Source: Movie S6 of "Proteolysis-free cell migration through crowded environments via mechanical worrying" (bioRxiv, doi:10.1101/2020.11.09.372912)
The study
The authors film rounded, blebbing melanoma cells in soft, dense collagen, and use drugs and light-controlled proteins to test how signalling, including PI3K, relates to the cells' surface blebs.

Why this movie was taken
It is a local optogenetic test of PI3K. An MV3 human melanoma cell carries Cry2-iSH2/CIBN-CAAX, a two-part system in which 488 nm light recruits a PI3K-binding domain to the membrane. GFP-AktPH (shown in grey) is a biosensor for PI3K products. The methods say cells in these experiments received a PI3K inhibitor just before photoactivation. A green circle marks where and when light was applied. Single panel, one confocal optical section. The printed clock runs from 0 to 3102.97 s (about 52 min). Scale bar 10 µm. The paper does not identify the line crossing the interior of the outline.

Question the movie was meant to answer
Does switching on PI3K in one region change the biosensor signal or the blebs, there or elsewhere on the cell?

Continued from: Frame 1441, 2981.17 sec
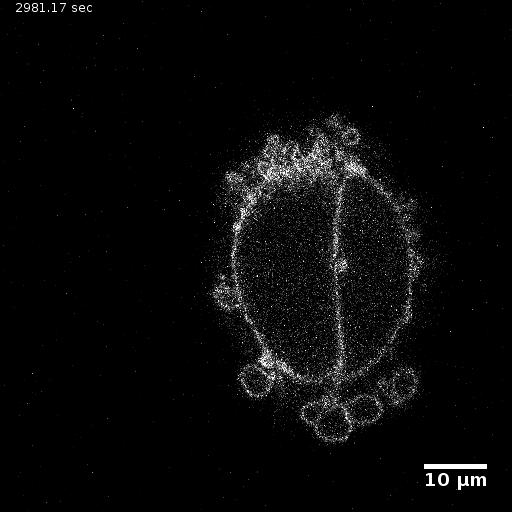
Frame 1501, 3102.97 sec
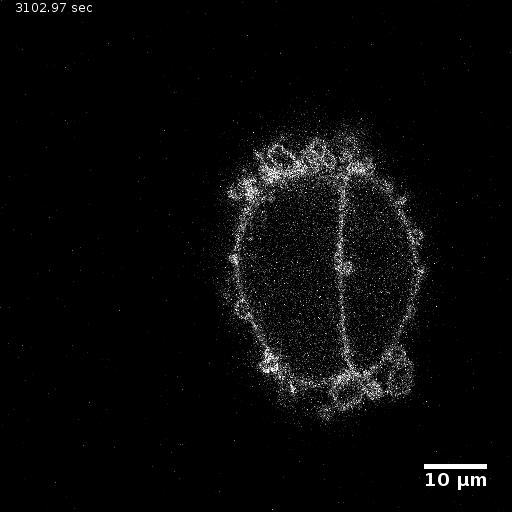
The surface keeps cycling locally, and blebs at the lower end, large and round for several minutes, start to retract. There the 5 µm bleb at the foot of the flank shrinks from about 3024 s to a bright AktPH knot by 3085-3103 s, and blebs next to the line reach about 6 µm before crumpling. A 4-5 µm bleb low on the sparse side flattens between 3024 and 3060 s, and one on the upper flank shoulder collapses between 3060 and 3085 s. Actomyosin contraction beneath re-formed cortex probably drives these retractions.

The formerly lit end still carries 3-5 µm blebs, one with a distinct outline from 3024 s, but its brightest AktPH membrane is now at its pre-light level, so the earlier fading was not just a passing blur. The flank and sparse side are also nearly equal in AktPH. The line meets both compartments at a notch in the lower surface, again favouring two cells.

Overall, upper-end AktPH and bleb size rose during light, stayed high for about ten minutes afterwards and then returned to baseline, while AktPH inside the compartments did the reverse. This reversibility supports a PI3K response, but unlit membrane also blebbed, the section drifted and there is only one cell, so a causal effect on blebs remains unproven here.

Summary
MV3 melanoma cells bleb when pressure pushes out poorly anchored membrane; known bleb biology says actin and myosin then pull it back. AktPH reports PI3K lipids on this membrane, but stacked membrane also brightens it. At 0 s blebs crowd one flank and both ends. The light mark, which should recruit PI3K to the upper end, appears between 249 and 256 s and disappears between 1061 and 1075 s. During light, upper-end AktPH brightens by about a third, AktPH inside the flank-side compartment halves, and lit blebs grow from about 3 to 5 µm, while the unlit flank inflates and retracts blebs 9-12 µm across and the lower end loses its blebs. Upper-end AktPH stays high until about 1700 s. It then fades to its pre-light level by 3000 s as the interior signal recovers, small round blebs return to the upper end, and the lower end blebs again. The interior line, which spans the outline from upper to lower surface, probably separates two adjoining cells, though no nuclear or junction label confirms this.

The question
Partly yes. Membrane AktPH at the lit end rises by about 20% by 383 s and a third by 1061 s, while the unlit flank does not brighten, and the interior signal falls. In HEK cells, a similar switch also depletes cytoplasmic AktPH and recovers in about 10 minutes (PMC3737352); the changes here are slower, over minutes to half an hour. Closed compartments under light widen from a median near 3 µm to about 5 µm and return to about 3 µm by 1900-2300 s, so bleb size, rather than bleb number, follows the signal. Bleaching cannot explain an interior signal that recovers, and a slip to another plane at 1112 s leaves it low. Still, packing of membrane brightens walls and may merge blebs, the section shifted between 1061 and 1075 s, blebs just outside the mark also grew, and this is one cell. Unlit control cells, a non-PI3K-binding construct, and a membrane reference dye would be needed to decide.

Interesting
1. The lower end loses its large blebs during light (683 s), is nearly bare at 1178 s, and blebs again from 1915 s, in step with the interior AktPH. The ends may compete for pressure, membrane or PI3K signalling. Confidence is low to moderate: another plane at 1112 s showed only some of the missing blebs, but slow drift remains possible. Volumetric imaging with repeated light on/off cycles, alternating ends, would test this.

2. Flank retraction leaves AktPH-bright projections 4-5 µm long (1148 s), which shorten by 1453 s. They could be folded bleb walls, retraction fibres anchored to collagen, or filopodia. Their presence is certain, their identity is not. Actin, membrane and collagen labels would separate these options.

3. The flank starts more than twice as bright in AktPH as the sparse side, yet the two are nearly equal by 3100 s. Prolonged local activation may have reset the cell's PI3K polarity, or the inhibitor or a changed section may have reduced the difference. Confidence in the fading is moderate, in the cause low. Following unlit, inhibitor-treated cells in 3D for the same hour would test it.

